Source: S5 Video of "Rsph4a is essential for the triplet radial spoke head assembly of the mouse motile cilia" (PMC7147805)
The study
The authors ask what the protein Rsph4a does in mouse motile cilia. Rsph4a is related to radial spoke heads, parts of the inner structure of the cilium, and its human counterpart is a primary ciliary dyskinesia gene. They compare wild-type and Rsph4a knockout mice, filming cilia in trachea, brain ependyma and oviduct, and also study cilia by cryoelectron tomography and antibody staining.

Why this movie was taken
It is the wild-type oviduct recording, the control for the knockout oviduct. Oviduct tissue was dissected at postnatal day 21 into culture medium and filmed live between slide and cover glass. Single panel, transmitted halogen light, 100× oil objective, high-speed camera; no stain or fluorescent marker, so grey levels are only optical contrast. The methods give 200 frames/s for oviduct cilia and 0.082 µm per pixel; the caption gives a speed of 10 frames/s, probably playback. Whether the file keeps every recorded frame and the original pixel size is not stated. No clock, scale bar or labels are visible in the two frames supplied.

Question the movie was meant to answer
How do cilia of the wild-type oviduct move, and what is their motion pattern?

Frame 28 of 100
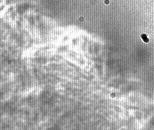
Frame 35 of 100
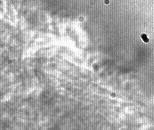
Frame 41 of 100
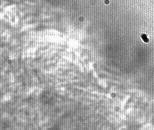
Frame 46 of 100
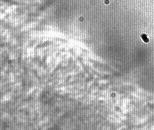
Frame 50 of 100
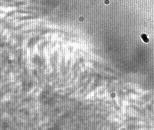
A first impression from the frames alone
Wild-type beat contains a long dwell; losing such dwells could explain the faster knockout cycle. Deep shoulder cilia lie low and change little in about frames 22-38 and 67-79, and pause briefly when upright near frames 54-56. Dwells therefore take up roughly a third of the 44-frame beat. The notes report that the knockout pattern recurs about every 20 frames, so the control is the slower genotype. A back-and-forth stroke must stop twice per beat, whereas a rotating cilium need not. Guess: spoke heads do more than set the beat plane; they also help hold one dynein set off until the stroke ends. Without them, switching could run continuously around the axoneme, removing the pauses and shortening the cycle. Frame-rate or temperature differences between files are a strong alternative.

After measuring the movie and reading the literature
Normal oviduct cilia pause; knockout link unproven
In one movie of normal mouse oviduct, the lower shafts of part of a cilia tuft nearly stop for about a third of each of two recorded beats; rests like this are already known, and one side-view knockout movie cannot show that losing the rest is why knockout cilia cycle faster.

The decisive tests for a knockout effect cannot be run here: raw frame timing and live temperature are unknown, no single cilium could be traced, and each genotype offers one usable side-view oviduct movie.

What is seen is narrower. In one wild-type tuft, shafts snap from upright to low near frames 17 and 61 and rise near 47 and 92. During the two named low stretches the deep shoulder changes about half as much as when it moves. Counted by tile, 4 of 6 slow in both stretches, one in the second only and one in neither; the upright pause is clear in 3 of 6. Outer layers keep moving. The dwell is real for part of the shoulder, about a third of a 45-frame beat, over two low phases.

Both knockout oviduct movies recur sooner, at about 20 frames, with a 25-frame component in S7. In S7, the only one where shaft angle can be followed, motion is more even: half the turning takes 0.21-0.27 of the time, against 0.11-0.19 in wild type, with no overlap among six tiles each, and the difference survives matching the sampling. Peak turning speed is equal by tile and lower by the earlier windows. This favours a shortened rest. Against it, slow fractions overlap, the first half of S7 alone overlaps wild type, wild-type angles are noisier, swing appears smaller, and S7 still slows at stroke ends.

The proposed mechanism, that rotating cilia need not stop, is contradicted by this pair: S7 beats back and forth yet has a similar period to rotating S6, and the paper reports planar small-amplitude beating in 73% of 52 cells. Dynein switching was not measured.

The recordings are poorly matched for speed. S1, S5 and S6 were re-formatted at revision and S5 was replaced. The wild-type trachea is slow too, about 87 frames, which suggests either a shared genotype effect or slow or differently sampled controls.

The paper opened at Fig 1, text, Methods and response letter gives no frequency or pause. Rests between beats are known in mouse tracheal cilia and change severalfold with pH. Related spoke defects show normal or reduced frequency, not doubled.

Verdict: an ordinary dwell, partly confirmed; a suggestive one-movie difference with untested cause; a rotation account that does not hold.

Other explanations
1. Dwell loss shortens the cycle. For: 45 minus about 20 dwell frames leaves about 25, near 20; S7 more even (half-path time 0.21-0.27 against 0.11-0.19) with peak speed not higher. Against: one field per genotype; slow fractions overlap; S7 keeps a slow phase; projected angle; swing smaller. About 0.2 as main cause.
2. Rotation removes the need to stop. Against: S7 beats back and forth in 1 of 1 movie at a similar 20-25 frame period to rotating S6; planar small-amplitude beating is 73% of 52 KO oviduct cells in the paper. About 0.05.
3. Smaller swing at equal mean speed. For: random windows, about 4.9 (222/45) against 4.7 (94/20) deg/frame. Against: tile swings are unreliable and directly measured mean speed was 6.9 against 7.7. About 0.35 contributing.
4. Frame sampling or format. For: S1, S5 and S6 were re-formatted in frame number and speed; S5 newly chosen. Nominal 200 frames/s gives about 2.3 Hz for WT trachea and 17 Hz for KO. Against: re-formatted S6 agrees with S7. About 0.3 contributing.
5. Temperature, pH or health. Live temperature not stated. About 0.4 contributing.
6. Drift, focus or repeated frames making the dwell. Against: fixed specks still, no repeats. Under 0.05. Contributions overlap.

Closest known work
Nearest: PMC11312401 (opened, passages), isolated mouse tracheal cilia; rest interval and effective-stroke time shorten as frequency rises, recovery stroke constant. Same: a rest phase that helps set frequency. Differs: pH, trachea, no spoke mutant. Left as new: only a possible reduction of the rest in Rsph4a knockout oviduct, in one movie.
PMC9257073 (opened): RSPH4A patients, rotation, 7.2 and 11.4 Hz against 10.1 Hz, not significant.
PMC13072258 (opened): RSPH4A founder variant, lower amplitude and frequency (8.5 against 11.4 Hz).
PMC4049301 (opened): RSPH1, normal-range frequency, reduced amplitude, circling.
PMC7382491 (opened): Rsph9 knockout ependyma, lower amplitude, rotation, frequency not significantly changed.
PMC12541429 (opened): EFCAB10 or AK8 loss, rotation, lower frequency.
PMC4538602 (opened): mouse oviduct, explants beat slower than in vivo.
None of these, in the passages read, measured a dwell in a spoke-head mutant. Shinohara 2015 (Dev Cell) not opened, known only as cited.

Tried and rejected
Whole-frame change does not show the dwell (6.5-8.2 throughout). Patch low-activity fraction (medians 0.35 WT, 0.22 S6, 0.26 S7) peaks at tuft borders and on a pushed particle, so not used as dwell. Shaft angle in S6 rejected, coherence 0.16. WT coherence is also low, 0.23-0.40, against 0.50-0.64 in S7, so angle noise may add to the WT unevenness. S1's FFT period of 80 rejected for lag correlation 0.17 at 86-90, itself less than two beats. KO split into 44-frame halves: first half half-path time 0.16-0.27, which overlaps WT; last half 0.20-0.27. Swing from tiles rejected for unwrapping errors. My first calculation that smaller swing alone explains the cycle is weakened by the tile test.

